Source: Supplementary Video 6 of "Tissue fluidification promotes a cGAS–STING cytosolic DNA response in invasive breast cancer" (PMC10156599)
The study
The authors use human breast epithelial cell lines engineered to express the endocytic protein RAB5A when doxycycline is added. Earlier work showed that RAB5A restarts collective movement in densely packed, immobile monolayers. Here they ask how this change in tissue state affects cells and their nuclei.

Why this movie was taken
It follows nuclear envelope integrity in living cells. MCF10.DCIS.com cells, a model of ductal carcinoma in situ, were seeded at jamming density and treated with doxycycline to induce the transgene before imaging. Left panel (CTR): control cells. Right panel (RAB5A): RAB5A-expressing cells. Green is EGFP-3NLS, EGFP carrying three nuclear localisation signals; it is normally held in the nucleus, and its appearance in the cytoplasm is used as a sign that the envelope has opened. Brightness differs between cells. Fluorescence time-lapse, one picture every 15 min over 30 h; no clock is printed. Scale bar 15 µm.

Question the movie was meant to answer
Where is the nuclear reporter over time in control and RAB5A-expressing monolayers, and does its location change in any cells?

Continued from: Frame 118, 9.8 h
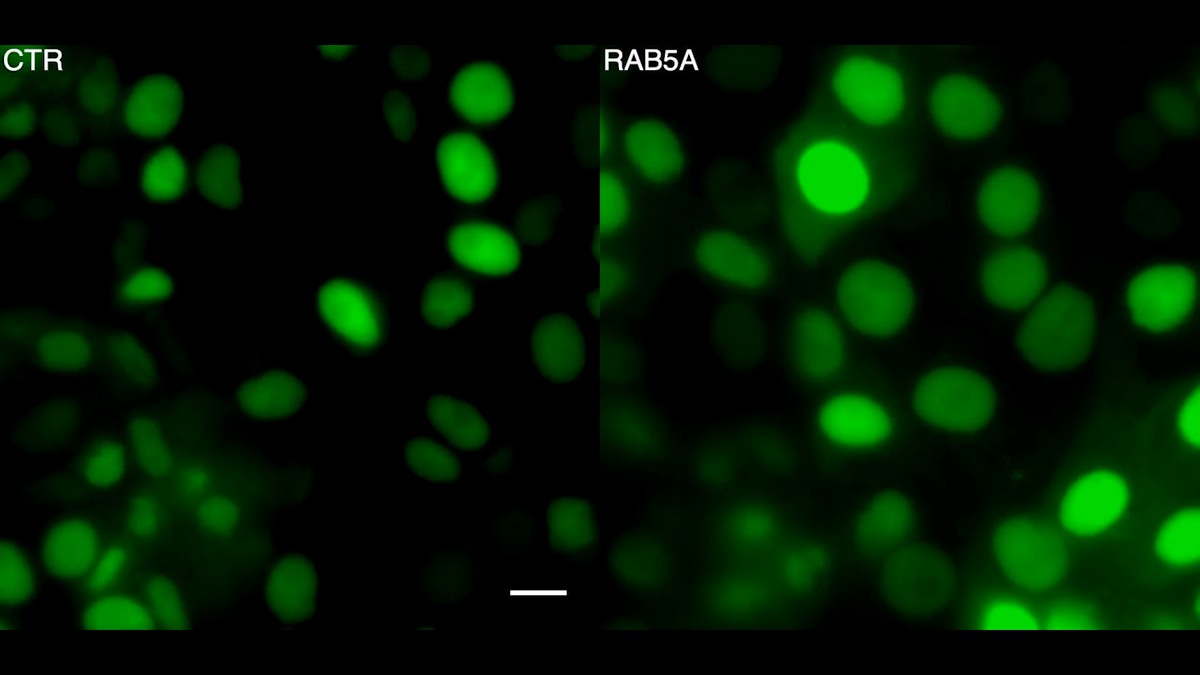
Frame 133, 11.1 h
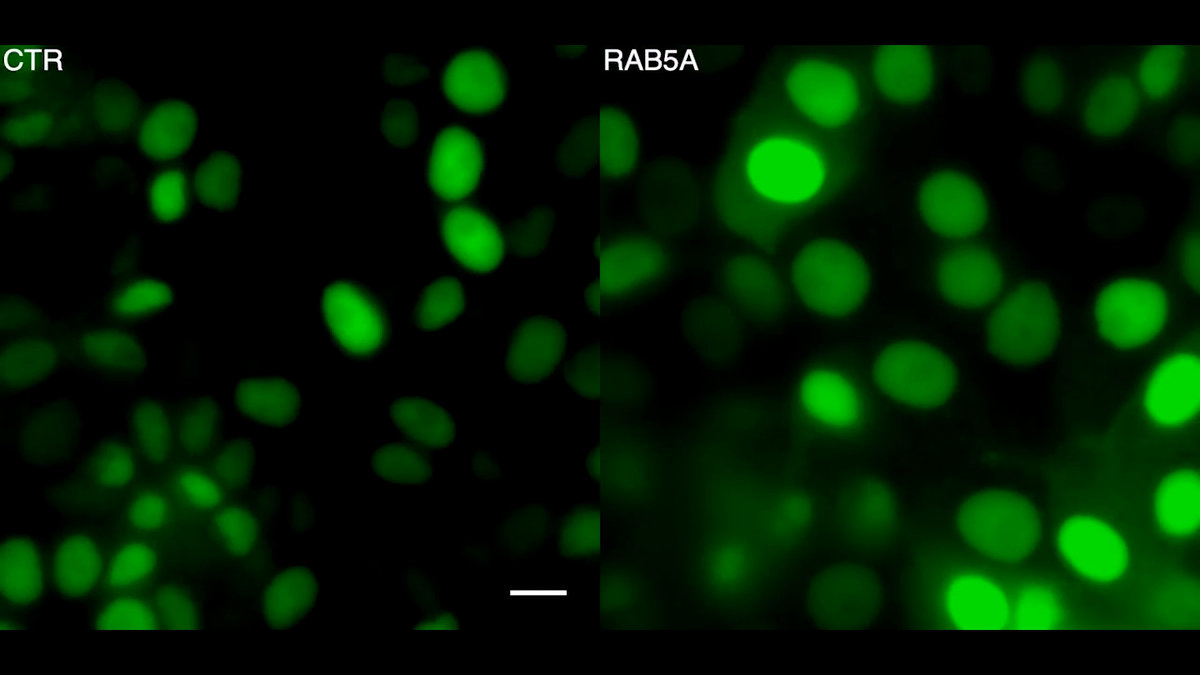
Two control cells in the crowded region now look like cells finishing mitosis. The first pair of nuclei sharpens and brightens as haze around it thins. By 10.5 to 10.9 h two more dim nuclei, about 14 µm apart, emerge where the cell that opened at 8.8 h had spread its haze, so they are probably its daughters, although refocusing could also reveal them. In the sparser area the dim disc lasts until 10.5 h and disperses by 10.8 h; one small, faint nucleus stands close by at 11.0 h, without a clear sister, so mitosis is likely there but not shown.

RAB5A cells keep streaming, mostly 8 to 15 µm, though two nuclei behind the hazy cell's tail cover about 21 to 27 µm, so neighbours slide past one another. One of them dims and softens gradually while moving, more like leaving focus than a sudden tear. The bright diverging nucleus turns sharply, lengthening as it does, and the brightest one flattens from round to oval. Both remain filled, and the latter's cytoplasmic haze shows no burst, so reorientation and strain still occur with apparently closed envelopes.

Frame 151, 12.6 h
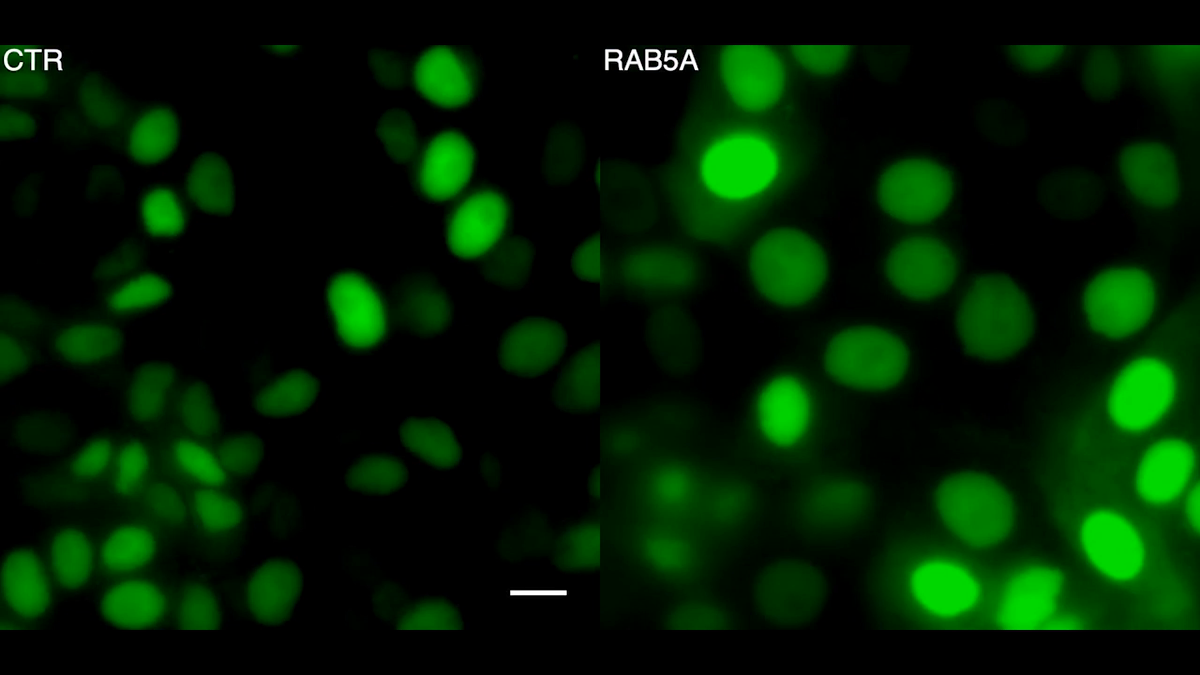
A control cell next to the brightest isolated nucleus loses its nuclear barrier. Its oval nucleus holds EGFP until 11.8 h; at 12.1 h the reporter spreads to one side of a smaller bright remnant, and by 12.6 h only a dim haze about 14 µm across remains. Mitotic envelope breakdown is still my first guess, but the one-sided start would also suit a local rupture, so daughters or refilling must decide. In the crowded region the old haze keeps thinning around sharper small nuclei, consistent with import by closed envelopes.

RAB5A cells still stream, faster on the hazy cell's side (about 10 to 13 µm) than on the far side (about 4 to 10 µm), where the bright diverging nucleus drifts some 5 µm against the flow. Such gradients should shear neighbours, yet nuclei turn and the pointed dim one smooths without leaking. The hazy cell's tapered tail shortens and blunts by 12.6 h, probably retracting, while its nucleus stays filled.

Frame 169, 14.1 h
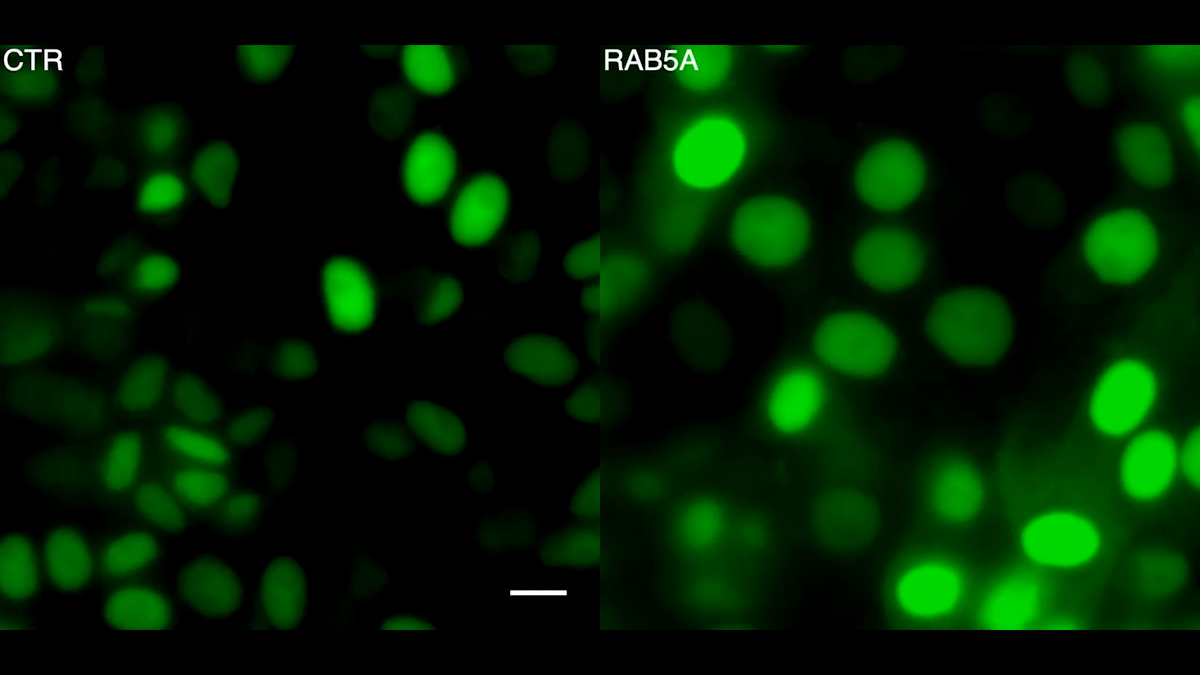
The control cell beside the brightest isolated nucleus closes a nucleus again. Its dim haze lasts until 13.4 h, then from 13.6 h the reporter gathers into one small, compact nucleus at one side, holding a little over half of its earlier signal by 14.0 h, while faint haze remains toward the brightest nucleus. A daughter nucleus would do this, and nearly 1.5 h open is long for a rupture, which in other cells is repaired in about 10 min (PMC13761373). But no sister appears, and the opening was one-sided, so repair stays possible. In the crowded region, another oval nucleus gives way by 13.1 h to a thin sliver beside a dim, rounded patch: mitosis, rupture or a height change.

RAB5A cells still stream unevenly, about 4 to 15 µm. A strongly expressing cell spreads a broad, thin front about 15 µm, mostly by 13.4 h, probably a lamellipodium outlined by surplus cytoplasmic EGFP. Its likely nucleus, still filled, swings across between 13.5 and 14.0 h as the cell advances. Ahead of that front, a large oval nucleus gradually shrinks and blurs while its core stays bright, perhaps squeezed or lifted out of focus; such slow change argues against sudden envelope breakdown, though a slow leak is not excluded.

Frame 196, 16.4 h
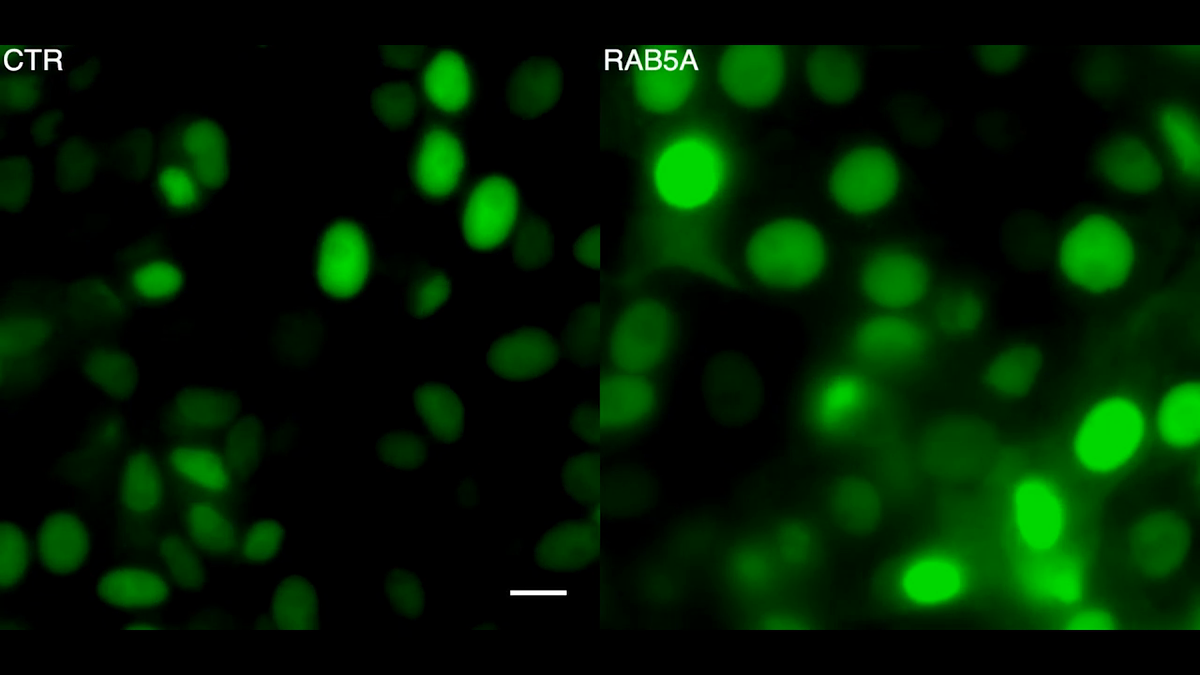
The RAB5A monolayer gives its first clear division. Its large dim nucleus loses containment by 14.3 h, EGFP fills a broad, even disc through 15.0 h, the disc parts into two territories at 15.3 h, and at 15.5 h a small nucleus emerges in each, brightening to lie about 22 µm apart at 16.4 h. Just ahead of the broad front, the nucleus that had been blurring stays filled until 15.3 h, then spills into haze and a dim disc about 21 µm across by 16.4 h, probably in mitosis too.

RAB5A streaming has slowed to roughly 3 to 5 µm per hour and lost its common direction, with some neighbours moving in opposing ways. The front cell's nucleus swings about a quarter-turn by 14.9 h and narrows at one end without a new leak.

In controls, a bright nucleus in the sparser upper cluster blurs from 13.8 h, is an even disc about 20 µm across at 14.5 h and disperses by 15.0 h, probably mitotic though daughters are hidden. A dimmer one near the brightest isolated nucleus is intact at 15.8 h and an even disc at 16.0 h. The nucleus that had reclosed regains about four-fifths of its former reporter by 15.0 h, still without a sister: more than one daughter should hold, so repair or failed division rivals mitosis.

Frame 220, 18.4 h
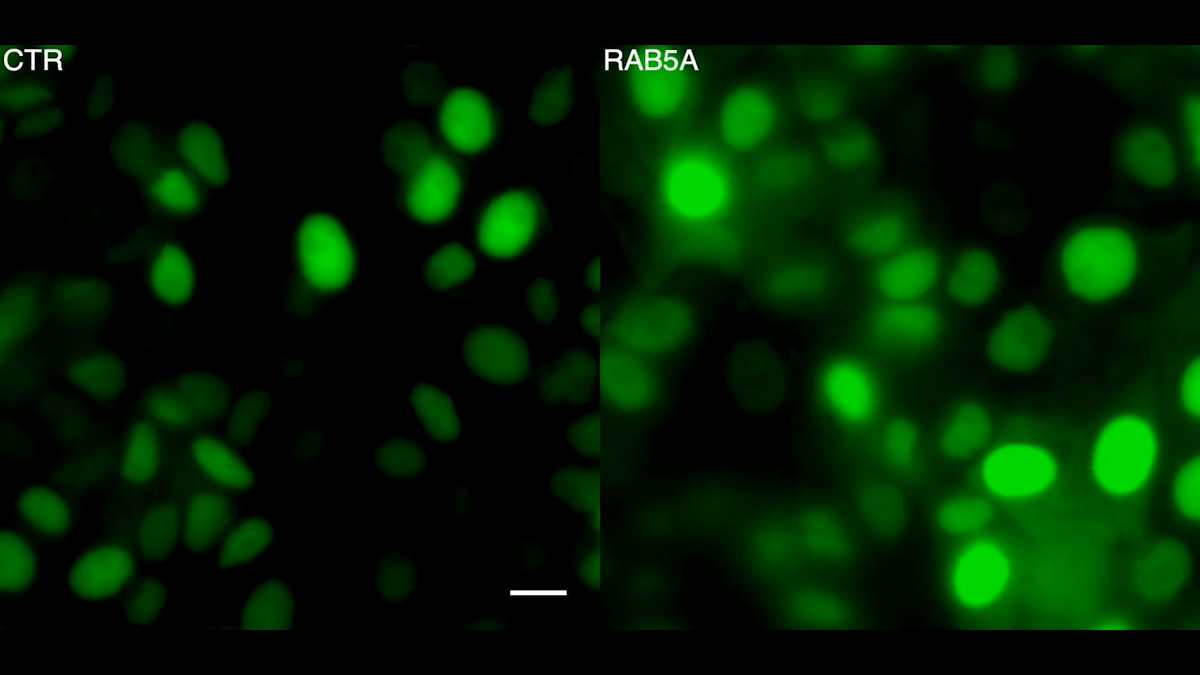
The RAB5A monolayer now shows a cluster of divisions, accounting for most of its reporter release. The dim disc ahead of the front cell resolves into two small nuclei between 16.8 and 17.0 h, about 22 µm apart, confirming the mitosis I suspected. Two neighbours near the hazy cell follow in turn, opening by 16.8 and 17.0 h. Each fills a broad, even oval that parts in two by 17.5 and 17.8 h, and small dim nuclei emerge by 18.1 and 18.4 h, as expected when daughter envelopes close and reimport EGFP.

One very bright nucleus beside the front cell is compact at 17.4 h, blurs at 17.5 h and leaves broad haze by 17.8 h. It is probably entering mitosis too, but rupture is not excluded without daughters.

The hazy cell draws in its spread cytoplasm, while a bright nucleus beside the new daughters turns crosswise by 17.7 h without emptying, perhaps as division loosens the packing. Control nuclei mostly jostle and stay filled. The dim control cell that opened at 16.0 h stays an even disc to 16.5 h, shrinks, and by 17.0 to 17.3 h is replaced by two small, faint nuclei about 18 µm apart, one tucked against the brightest isolated nucleus; they are probably its daughters.

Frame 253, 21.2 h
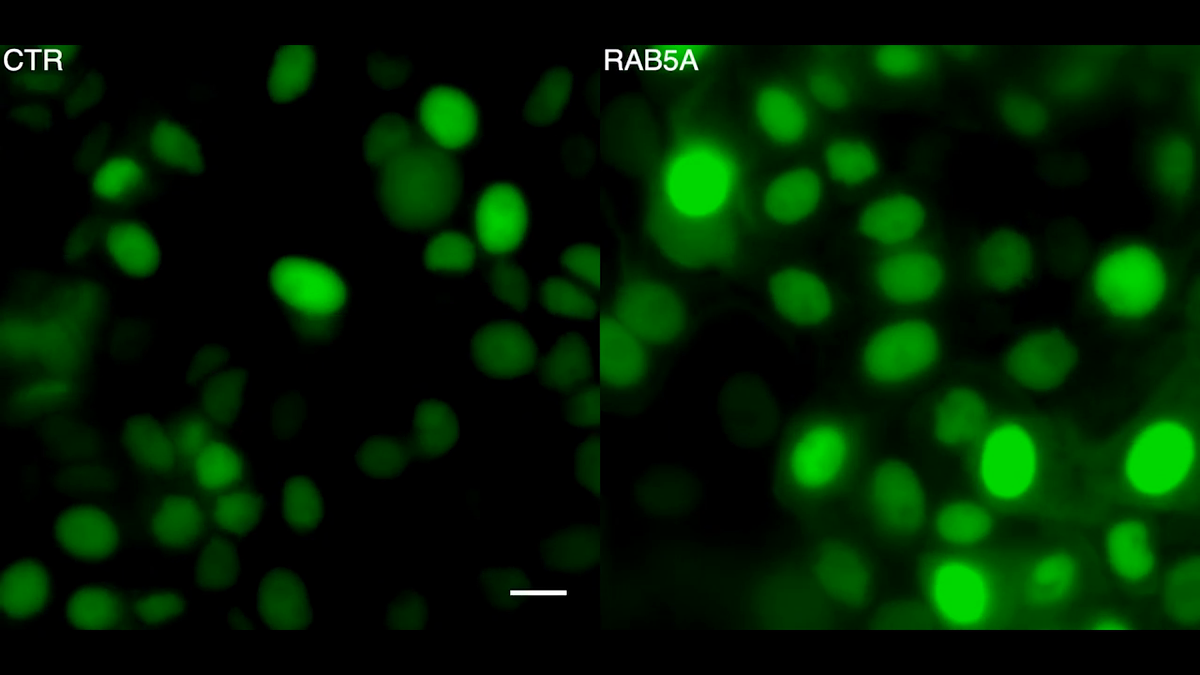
The RAB5A division wave is completing. The very bright cell beside the front cell was in mitosis, as suspected: its broad disc stays single through 18.9 h, a dark cleft divides it at 19.0 h, and a nucleus emerges in each half at 19.3 to 19.5 h, about 22 µm apart by 21.2 h, one of them notched, as daughter envelopes close and reimport EGFP. The earlier daughters near the hazy cell enlarge and sharpen as the haze around them clears, consistent with growing nuclei and active import.

The RAB5A sheet no longer streams. Nuclei shift about 4 to 5 µm per hour between pictures in no shared direction, the same as controls now. The front cell's bright nucleus turns a quarter-turn, mostly after 19.3 h, without leaking. The hazy cell rounds its cytoplasm into a lobe beside its filled nucleus.

In controls, a bright nucleus is intact at 20.8 h but an even disc about 21 µm across by 21.2 h, probably entering mitosis. At the edge of the crowded region, irregular, streaky haze spreads from about 19 h and persists; rupture, a stretched cell or overlapping cells could explain it. The brightest isolated nucleus rotates without emptying.

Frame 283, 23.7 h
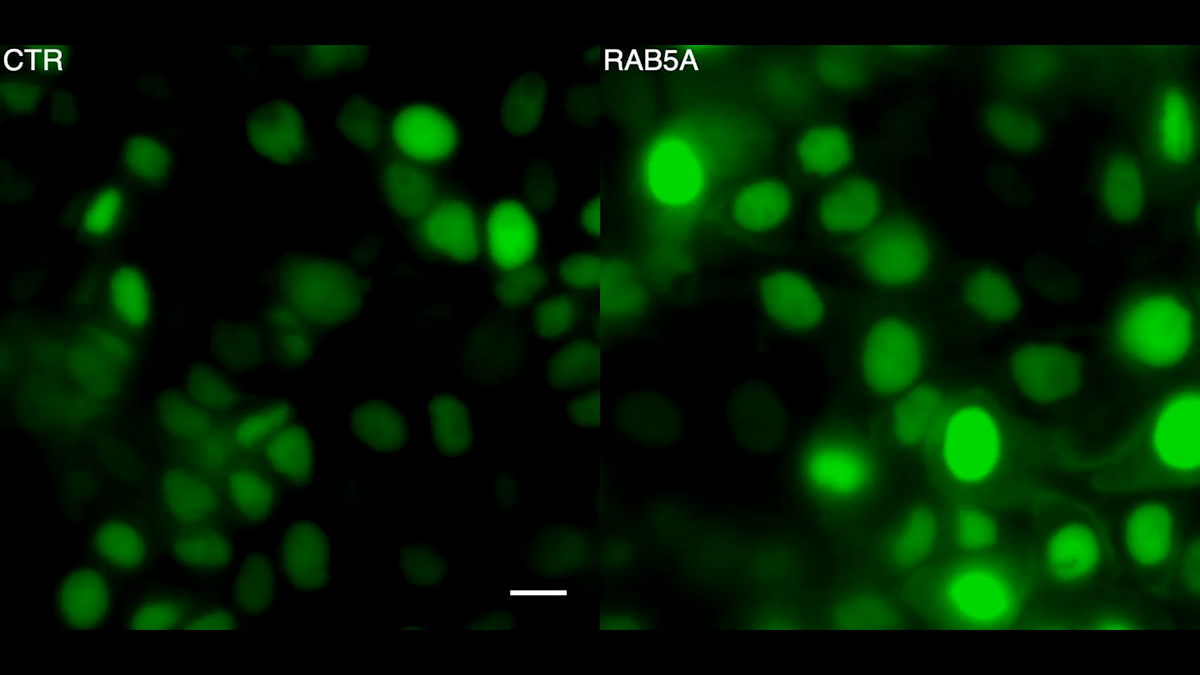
More control cells in this interval probably pass through mitosis, now including the brightest isolated cell. Its nucleus holds EGFP at 22.6 h, is an even disc by 22.8 h, about 23 µm across at 23.3 h, and becomes a smaller, irregular haze by 23.7 h. Envelope breakdown would explain the disc, but the change of outline leaves rupture open. The disc seen at 21.2 h fades by 22.0 h as nuclei flanking it sharpen and brighten, consistent with mitotic exit, though they were there before and I cannot assign daughters. Another oval control nucleus opens at the same time, by 22.8 h, to a dim, even disc that persists to 23.7 h.

In the RAB5A monolayer, a neighbour of the hazy cell divides. Its nucleus pales at 21.8 h as EGFP floods its cytoplasm, a broad, smooth oval forms by 22.0 h, and at 23.0 h the oval parts into two rounded territories, each beginning to show a dim nucleus by 23.7 h. Movement stays slow. The front cell's nucleus tilts and straightens, and a lobed neighbour elongates, both still filled. Thin cytoplasmic strands sharpen between bright cells, perhaps stretched or retracting processes.

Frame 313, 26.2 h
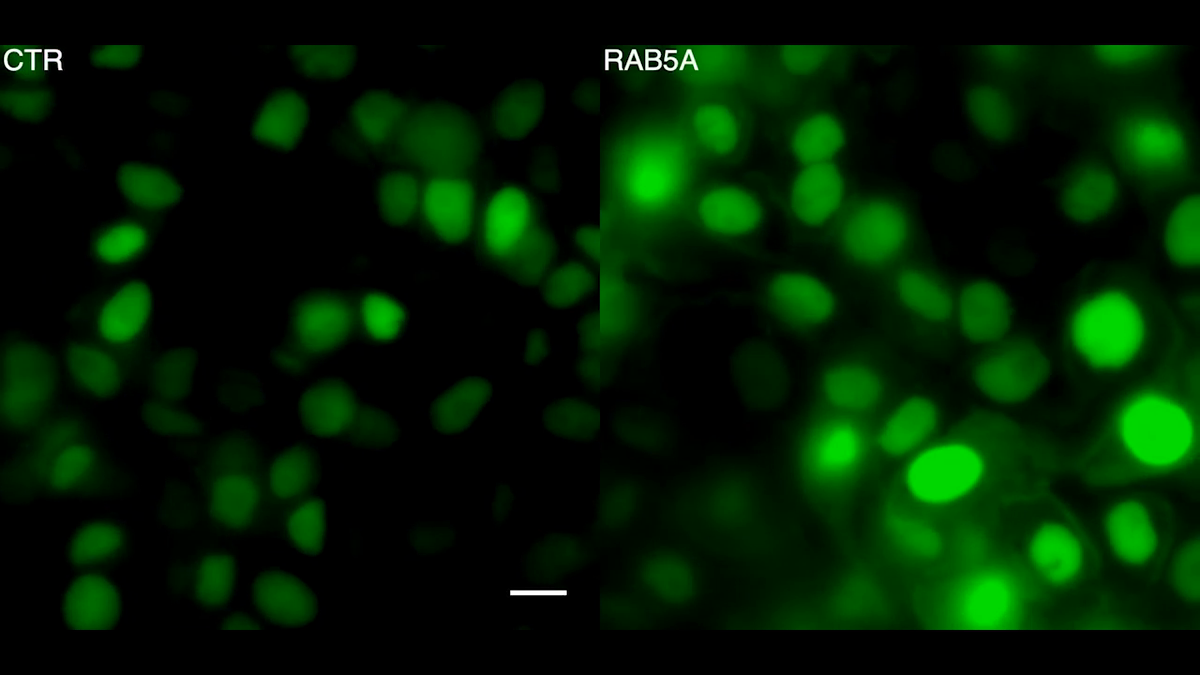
The RAB5A monolayer gives another clear division. A large oval nucleus beside the front cell is intact at 23.7 h, but by 23.8 to 24.1 h its EGFP has spread into a broad, even disc, as expected when the envelope breaks down in a rounding cell. The disc parts into two hazy territories at 25.0 h, probably cytokinesis, and a small nucleus condenses in each by 25.8 h; they lie about 31 µm apart at 26.2 h, sharper as import resumes. Beside the hazy cell, the nearer daughter of the cell that had parted in two sharpens from 23.8 to 24.3 h. The hazy cell's own nucleus blurs by 26.2 h with a bright core, so defocus or early release.

In controls, the irregular haze of the brightest isolated cell resolves into two adjoining nuclei by 24.3 to 24.5 h, about 16 µm apart at 26.2 h, each holding a little over a third of the parent's reporter. Shared so evenly between two nuclei, this was mitosis, not rupture. The dim disc that opened with it shrinks to one small nucleus by 24.5 h, with no clear sister. Another bright nucleus becomes a disc about 23 µm across by 25.0 h and stays open, probably mitotic.

The front cell's nucleus turns nearly crosswise without leaking.

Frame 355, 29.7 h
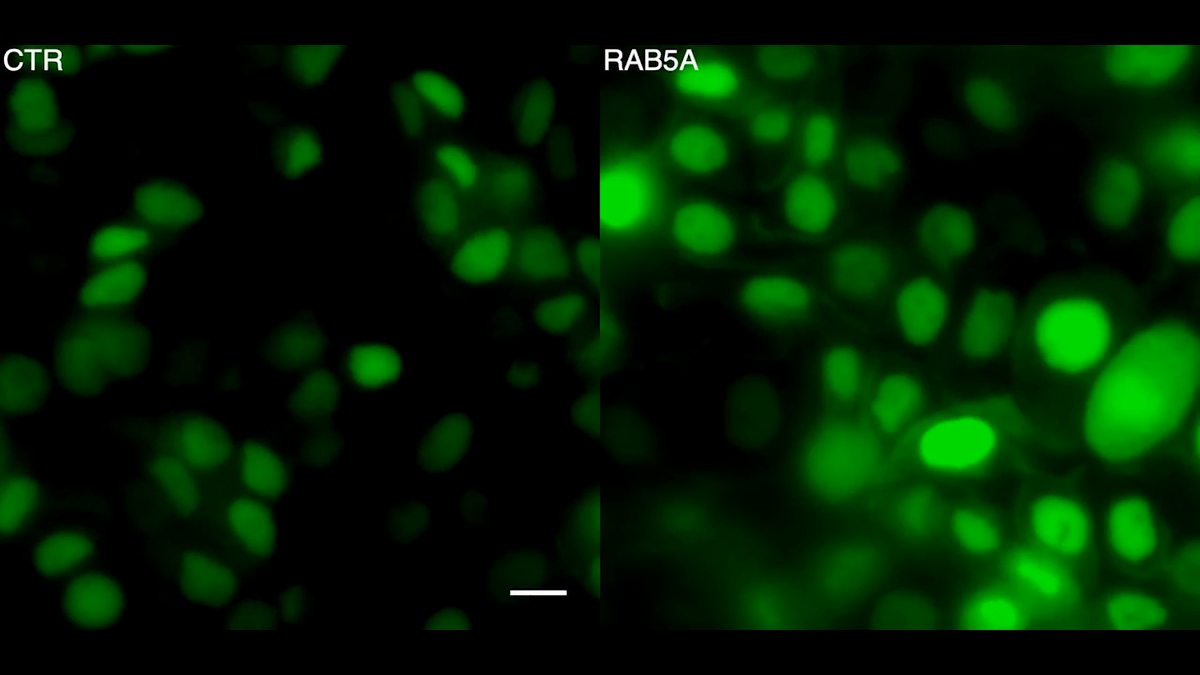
A very bright RAB5A nucleus, filled until 29.3 h, abruptly spills EGFP through its cell by 29.5 to 29.7 h. The angular cytoplasm becomes a smooth oval about 24 by 40 µm with a brighter centre. Early mitotic rounding could explain this, but the oval is larger and longer than earlier discs, so rupture remains open without daughters.

Other RAB5A releases look mitotic. A nucleus intact at 27.4 h is a broad oval from 27.5 h, parts into two territories at 28.5 h, and two nuclei emerge by 29.2 h, about 29 µm apart at 29.7 h. A blurred, bright-cored cell becomes a disc about 21 µm across by 28.5 h, probably dividing. Movement stays slow, a net 2 to 3 µm per hour, and the bright oval nucleus is briefly indented without emptying.

In controls, the earlier disc resolves into probable daughters, one by 27.0 h and the other by 28.3 h, each with somewhat under half of the parent's reporter. Its bright neighbour opens by 27.5 h, parts in two at 28.5 h and shows two dim nuclei by 29.2 h. Division thus explains most traceable release in both monolayers; rupture remains unproven.

